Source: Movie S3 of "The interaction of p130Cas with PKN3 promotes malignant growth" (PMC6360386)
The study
The authors ask whether PKN3 and p130Cas interact, where they are found in cells, and what this means for the actin cytoskeleton, growth and invasiveness of mouse embryonic fibroblasts (MEFs) and cancer cells. They compare normal PKN3 (WT), a mutant with an altered polyproline motif (mPR) and a mutant with a kinase-inactivating change in the catalytic domain (KD, K577E).

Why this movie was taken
It belongs to a set of live recordings of PKN3 variants together with actin; this one is the KD variant. The cells are p130Cas−/− MEFs re-expressing p130Cas, transiently transfected and plated on fibronectin-coated glass. Live confocal imaging, 63× oil objective. Three panels of the same field: left, GFP-PKN3 KD (grey); middle, mCherry-LifeAct, which labels F-actin (grey, labelled mCherry-LA); right, merge (PKN3 KD green, actin red, overlap yellow). No clock is printed; frame interval and total duration are not known to us. A yellow scale bar is shown, but its length is not given in the material available.

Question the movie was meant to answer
Where is kinase-inactive PKN3 relative to actin, and what do the shape and edge of the cell do over time?

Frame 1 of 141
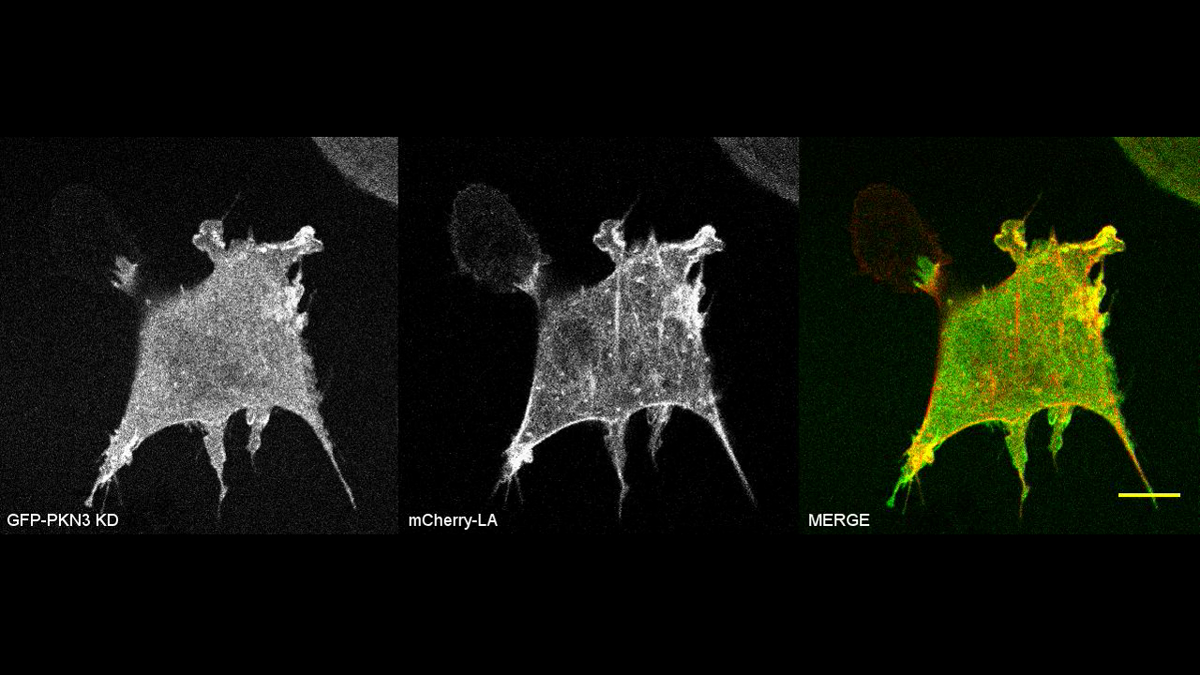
This mouse fibroblast holds itself spread by balancing contractile actin against integrin adhesions to fibronectin, while branched actin assembly pushes its membrane out in lamellipodia and ruffles. p130Cas is an adhesion scaffold that relays integrin signals to this machinery. PKN3 is a kinase of the Rho-effector PKN family, and its polyproline motif is a candidate docking site for the p130Cas SH3 domain. The KD mutation removes catalysis but should leave that motif intact, so the movie asks where PKN3 goes, and how the edge behaves, without its activity.

At the start the cell is well spread and under tension. LifeAct lines the smooth, inward-curved borders between tapering, probably adhesion-anchored extensions, as expected of contractile bundles, while only a few thin stress fibres cross the body. One end and the adjoining flank carry irregular, actin-rich lobes that look like ruffles, and a thin filopodium-like spike projects from one lobe. PKN3 KD fills the cytoplasm but is also bright in these lobes and in some extension tips, overlapping F-actin; it hardly marks the internal fibres or the straight border bundle. Kinase activity therefore seems unnecessary for its presence in ruffles, although folded, thicker membrane could raise both signals. A neighbour with weak LifeAct and almost no PKN3 KD touches one corner, and a patch bright in both markers sits at that contact, probably a piece of this cell's edge overlapping the neighbour. Direction of movement cannot yet be judged.

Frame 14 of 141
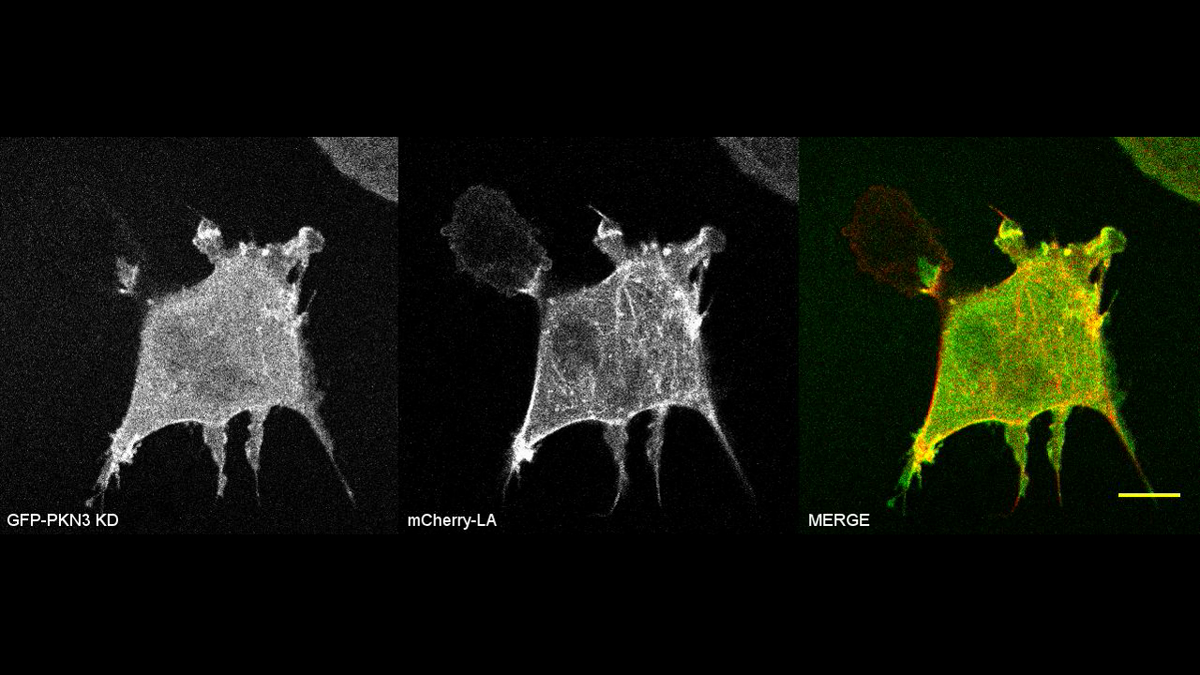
The cell largely keeps its anchored, tensed outline and remodels actin mainly at its ruffling end and flank, so this is local turnover, not net migration. The inward-curved borders and the main extensions barely shift, and the body loses only about 3% of its area, implying that adhesions and contractile bundles nearly balance. The broad actin-rich patch on the flank thins to a narrower strip, and a faint PKN3 KD-marked margin starts to show outside the flank's rim, the first sign that this side is letting go. The actin band joining the two end lobes breaks into bright spots while one lobe's rim becomes paler, probably as ruffles fold down and their branched filaments disassemble.

PKN3 KD weakens with F-actin in the flank patch and remains in the lobes, so it seems to accompany ruffle membrane or actin as it turns over, although loss of folded thickness would dim both signals. The filopodium-like spike on one lobe swings and lengthens. It is rich in LifeAct, at roughly a third to a half of the cytoplasmic level, and carries PKN3 KD faintly, at about a tenth to a fifth. Such a thin process would look faint for any cytoplasmic protein, so this shows neither recruitment nor exclusion. Inside, the long stress fibre shortens and fades while a slanted one beside it becomes clearer, either by reorganisation or by a slight focus change.

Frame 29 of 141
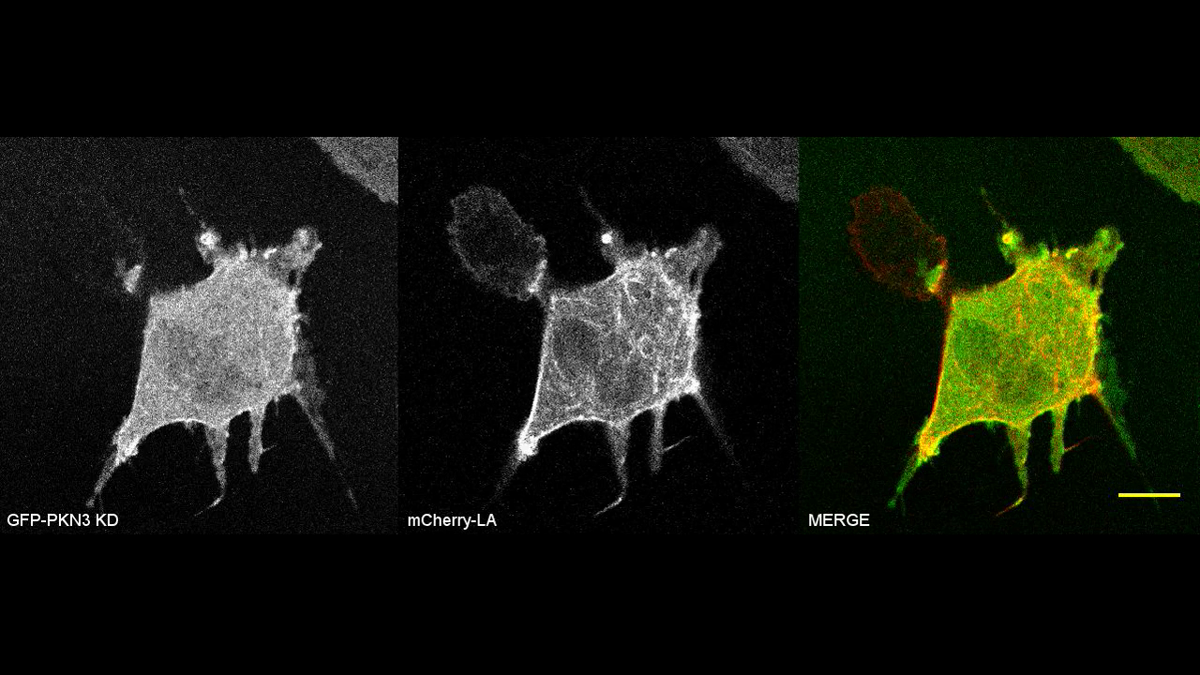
The cell is beginning to pull in its flank and the adjoining corner while the rest stays anchored; the body has lost about a tenth of its starting area. The actin strip along the flank narrows to a tight rim, and the corner draws inward gradually, its F-actin concentrating at the extension's base. Contractile actin is probably outpulling weakening adhesions there.

Outside this rim, PKN3 KD marks a widening, thin membrane apron and the corner's extension, where LifeAct has become weak. PKN3 KD may stay on membrane or in residual cytoplasm after F-actin has withdrawn. However, the apron and extension have also grown hazy in both markers, so the plane may now lie above the glass, and the two probes need not dim equally. The lobe's filopodium-like spike keeps swinging, with faint PKN3 KD along its LifeAct.

One of the two central extensions sends out a long, thin tail that bends and is then replaced by a straight side spike as the extension becomes blunter; the other's tail swings sideways, suggesting lost anchorage. The side spike and tails also carry some PKN3 KD. On the ruffling lobe, both markers form a ring, then a compact bright spot, probably a curling ruffle; a macropinosome is possible but unproven.

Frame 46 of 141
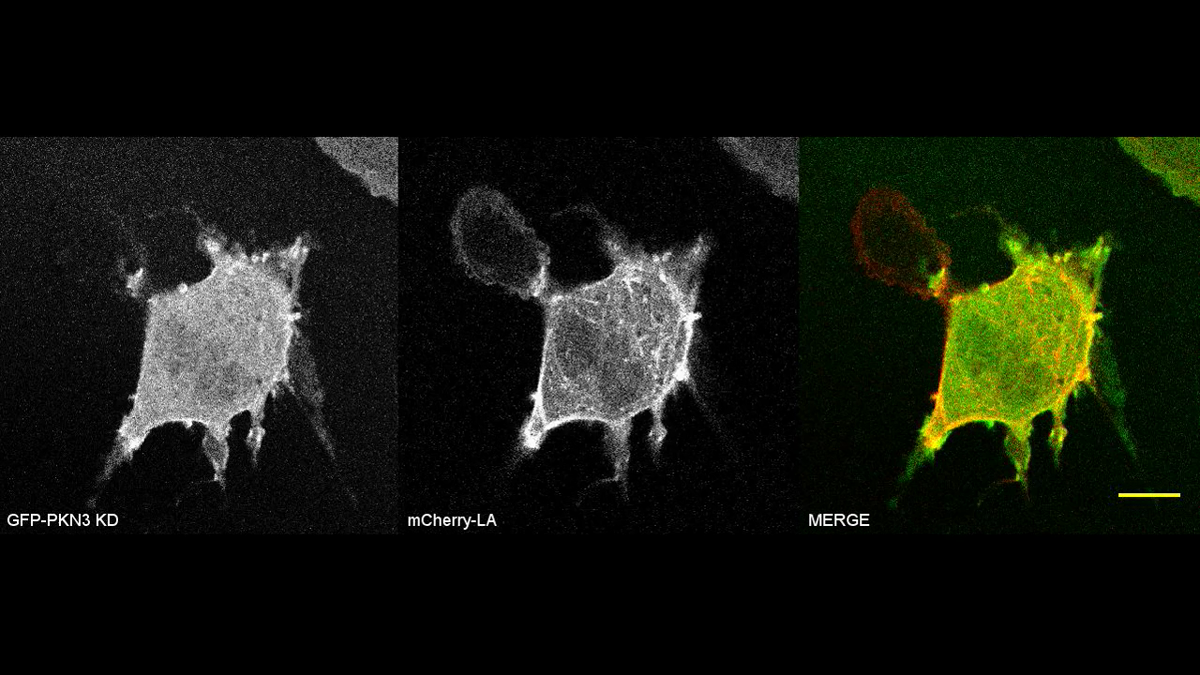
The cell keeps gathering itself in along the flank, while contractile actin rounds the border and its weakly held protrusions give way. The LifeAct rim moves inward until shortly before the end of this stretch and the body loses nearly a tenth of its area, but PKN3 KD still marks the apron and the corner extension left outside it. These look like thin, trailing attachments, although which adhesions remain is not visible, and their haze means that weak LifeAct there could partly be a matter of focus.

Beside the central extension, a neighbouring process loses its footing faster: its straight, actin-rich side spike lengthens slightly, then collapses and curls into a knob as the process shortens. Loss of tip adhesion or of bundled filaments would explain this.

At the ruffling end, the compact spot holding both markers fades as its lobe narrows, which fits an unfolding ruffle better than a lasting macropinosome. The far lobe of that end also pales and narrows to a point. The first lobe's spike grows into a long, bent thread carrying faint PKN3 KD as well as LifeAct, so the cell is still building filopodium-like protrusions while its sheet-like edge withdraws. PKN3 KD also remains along the tensed border, slightly above the level inside, so losing catalysis does not prevent its presence at the cortex.

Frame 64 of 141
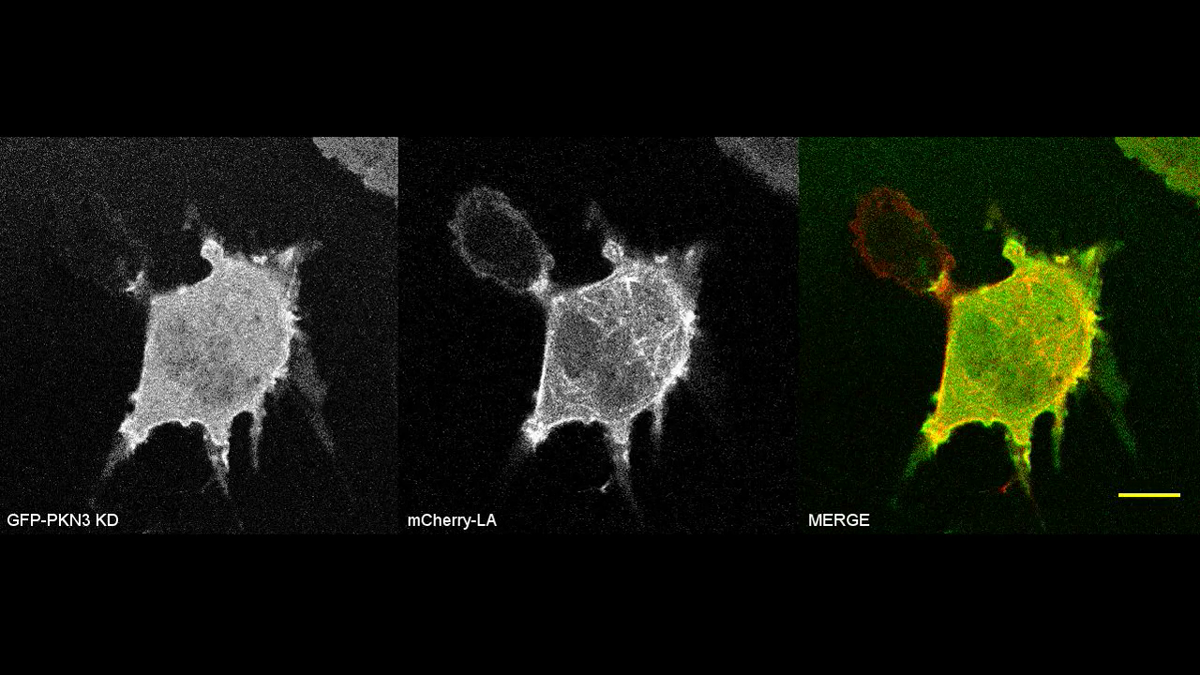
The cell body almost stops drawing inward, its area changing by only a few per cent at most, and holds its tension while its weakly anchored processes keep remodelling. The flank's LifeAct rim advances little and breaks up into small knobs that also carry PKN3 KD, probably cortex and membrane gathered up by the earlier retraction. The PKN3 KD-marked apron outside persists, which suggests that some attachment still resists pulling.

At the ruffling end, the long thread arches, then collapses to a short, blurred stub, and the lobe beneath it rounds into a ring bearing both markers. Lost tip support or filament disassembly could explain this. The far corner briefly throws out a curling protrusion rich in both markers that is soon reabsorbed. The border arc beside it becomes thinner and scalloped, hinting at locally slackening contractile actin, while the process that had curled into a knob straightens and thins.

The central extension's waving tail is rich in LifeAct and carries weaker but detectable PKN3 KD, about a fifth of the cytoplasmic level against about two fifths for LifeAct. Kinase-inactive PKN3 thus enters these filopodium-like tails without matching their actin, which a cytoplasmic protein in a very thin process would also do; its stronger accumulations remain in ruffled membrane and cortical knobs.

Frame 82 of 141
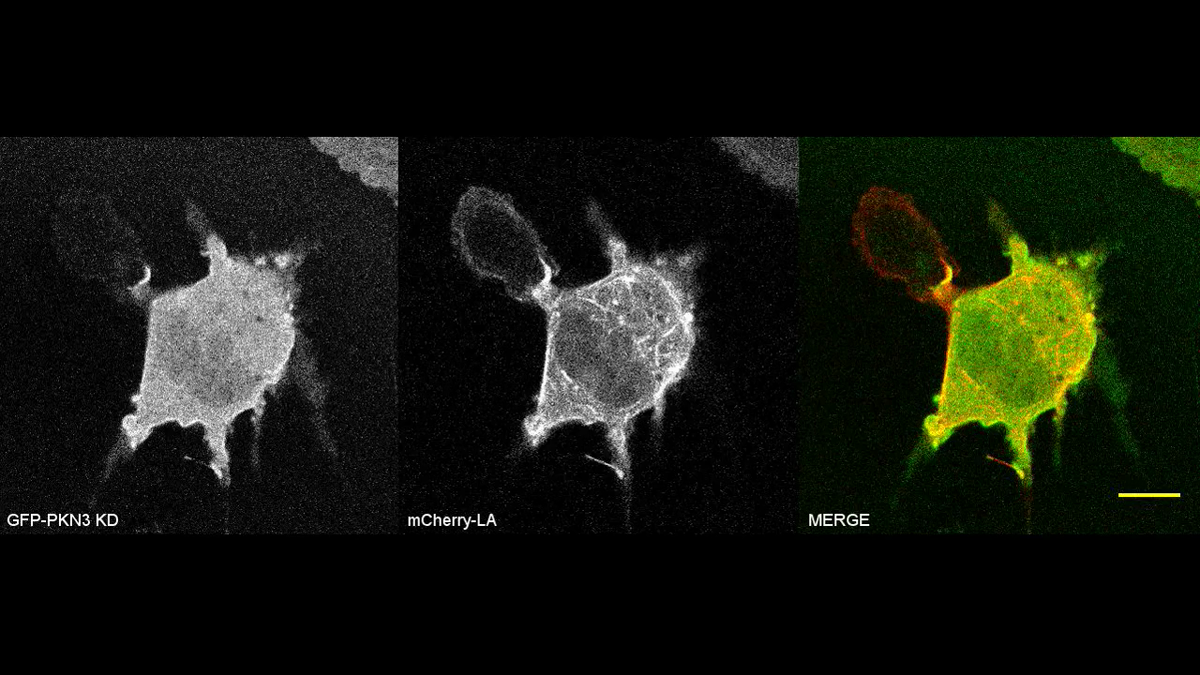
The cell keeps its overall tension but tidies its retracted flank and keeps working its free processes. The small knobs along the flank's LifeAct rim gradually merge into a smoother border, probably as gathered cortex is reabsorbed. The PKN3 KD-marked apron outside persists at nearly the same strength, so those attachments have not let go. The far lobe of the ruffling end, once a broad ruffle, has shrunk to a few rounded beads bearing both markers in front of a hazy remnant, so sheet-like edge has been lost there too.

At the contact with the neighbour, the patch holding both markers that has sat there since the start condenses into a bright crescent, while a LifeAct-rimmed loop briefly bulges beside it and is gone again. Because the neighbour has little PKN3 KD, the crescent is probably this cell's own edge pressed against it, though local recruitment in the neighbour is possible; the rounded loop is more likely a bleb of the neighbour.

The central extension's tail first shrinks to a knob, then a new long thread grows out sideways and straightens, with PKN3 KD visible along it but weaker than LifeAct. The ruffling lobe's ring fills in, and inside, a stress fibre beside the nuclear region sharpens, with little matching PKN3 KD.

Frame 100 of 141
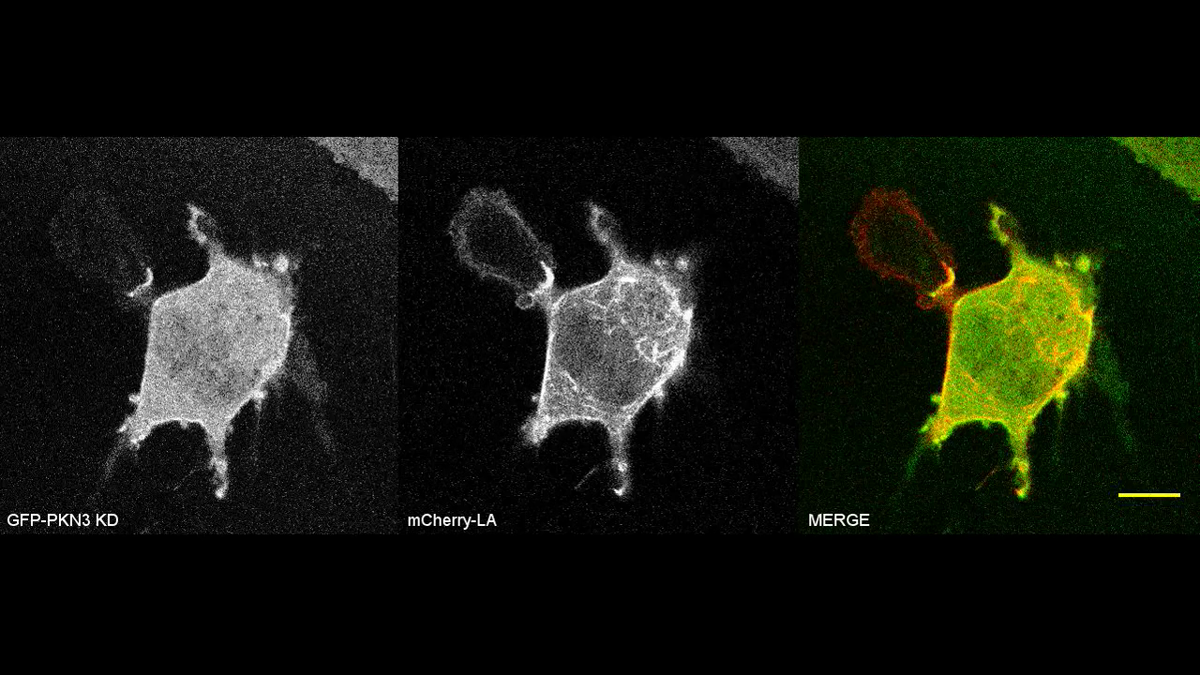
The cell's body contracts a little further, by about 6% of its area, while two free processes reorganise at their tips; most visible change is peripheral and brings no net migration. In the process nearest the neighbour, a filopodium-like LifeAct thread appears at the tip, swings and is lost, while a lip rich in both markers appears along one side, extends into a thin rim, then folds into an irregular loop. This looks like lifting, curling membrane with new or gathered cortical actin, and PKN3 KD accompanies it without catalysis, though folding alone would brighten both signals.

The central extension first reaches outward as a fine point, then pulls back to a bright knob, probably after losing tip anchorage. Its sideways thread collapses to a short stub, and a new straight thread then shoots out at another angle, with faint PKN3 KD along it, so these protrusions are replaced as well as lost. The scalloped border beside it straightens, suggesting that the tension lost earlier is regained.

At the cell contact, small LifeAct-rimmed loops come and go around the persisting crescent. They hold little PKN3 KD, so they probably belong to the neighbour. Inside, F-actin bundles gather into curved, ring-like arrays with little matching PKN3 KD.

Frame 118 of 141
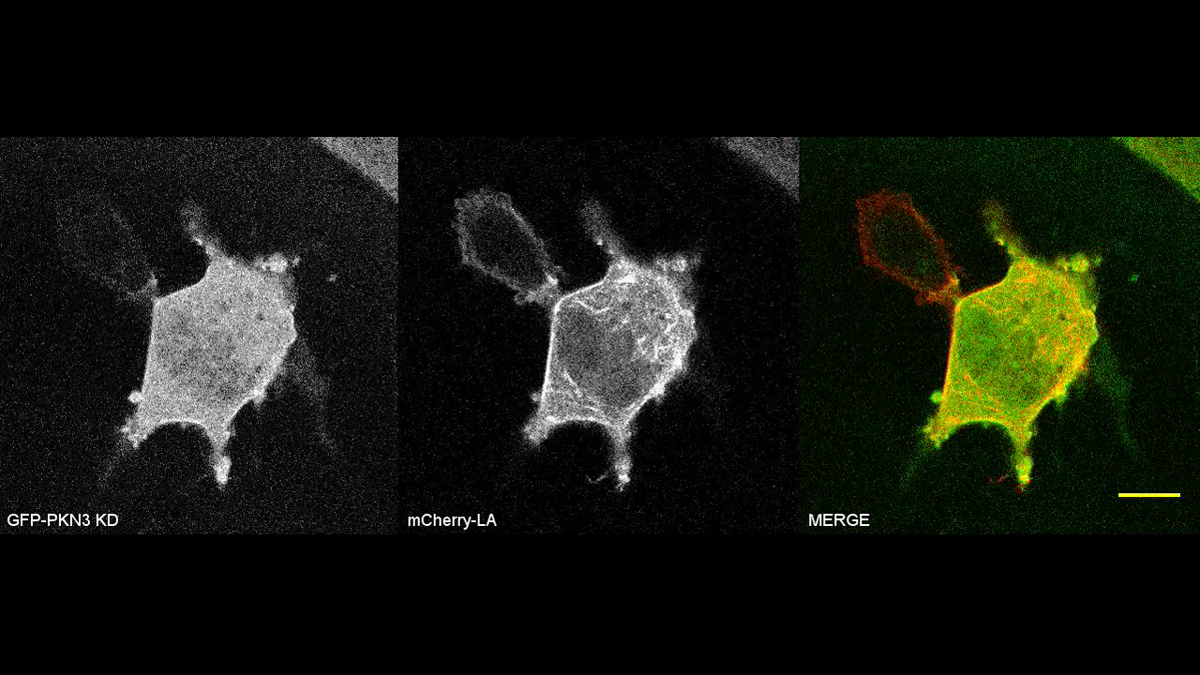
The cell lets go of its crescent at the neighbour and dismantles its ruffled tip while the tensed body stays in place, its area steady to within about 2%. At the contact, the bright crescent holding both markers breaks down to a small LifeAct patch early in this interval, and PKN3 KD falls to about half. A patch had held there from the start, so this looks like the release or withdrawal of a long-lived overlap of this cell's edge with the neighbour, though part of it may have left the focal plane.

The folded loop on the process nearest the neighbour also loses its sharp rim and becomes hazy in both markers, so it has either disassembled or lifted away from the glass. The central extension keeps its PKN3 KD-rich knob while its new sideways thread droops and shortens to a small curl; a second, short LifeAct thread points outward from the tip and is then drawn in. PKN3 KD is weaker than LifeAct in both threads, but it is present, including a spot at the outward tip.

On the flank, a small rounded bulge appears, edged by both markers, perhaps local protrusion or slackening cortex. Inside, a fibre near the contact-side border lengthens and buckles into a wave, suggesting it bears little tension, unlike the straight border bundles.

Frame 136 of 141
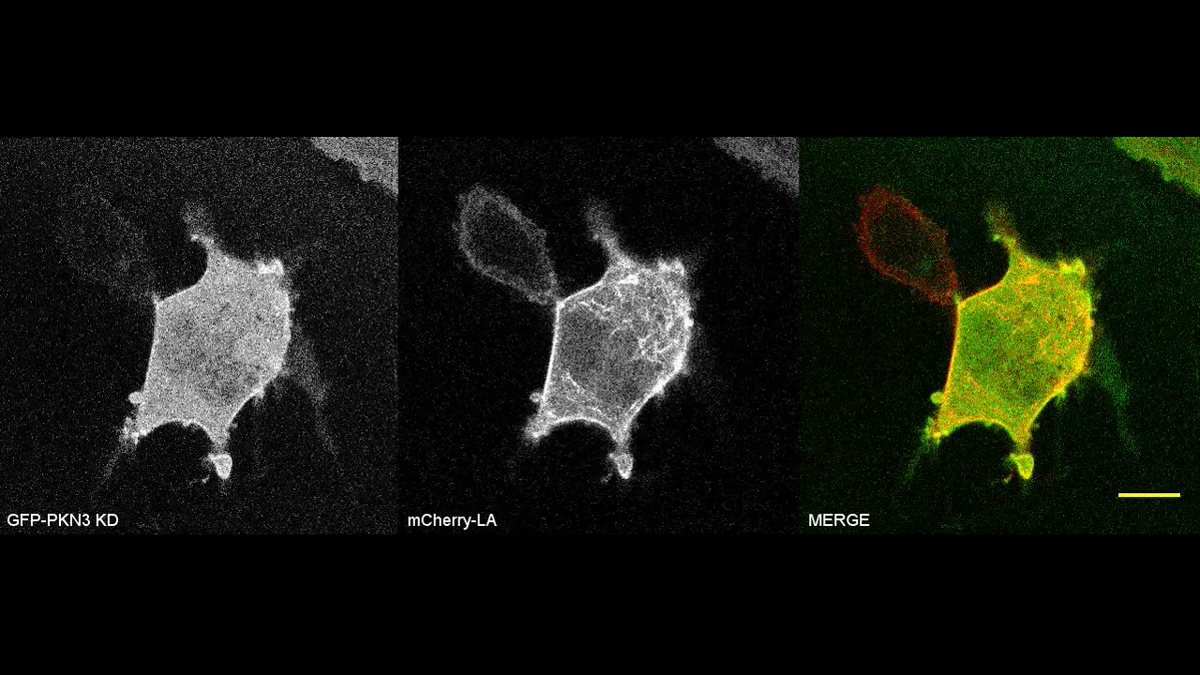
The cell still holds its tensed body in place while it recycles cortical actin at its free tips. The central extension draws in its last thread early, and its solid knob opens into a rounded loop rimmed by both markers. This looks like membrane at the tip spreading or curling, with kinase-inactive PKN3 following its cortex; by the end a new short side thread with visible PKN3 KD starts beside it. Meanwhile, the process nearest the neighbour throws out a straight LifeAct thread that swings, bends and is gone again, carrying much less PKN3 KD than F-actin. Such short-lived, swinging threads look like filopodia with poorly anchored tips, although lifting out of focus is possible.

At the contact, the last LifeAct patch disappears and the neighbour's end tapers to a narrow touch, so the overlap that had been there since the start is now given up. The flank's bulge flattens into a border with small knobs, so it did not become a lasting protrusion. The PKN3 KD-marked apron outside remains visible and LifeAct-poor. Inside, the buckled fibre fades into shorter pieces, consistent with a slack bundle coming apart, while the straight border bundles persist.

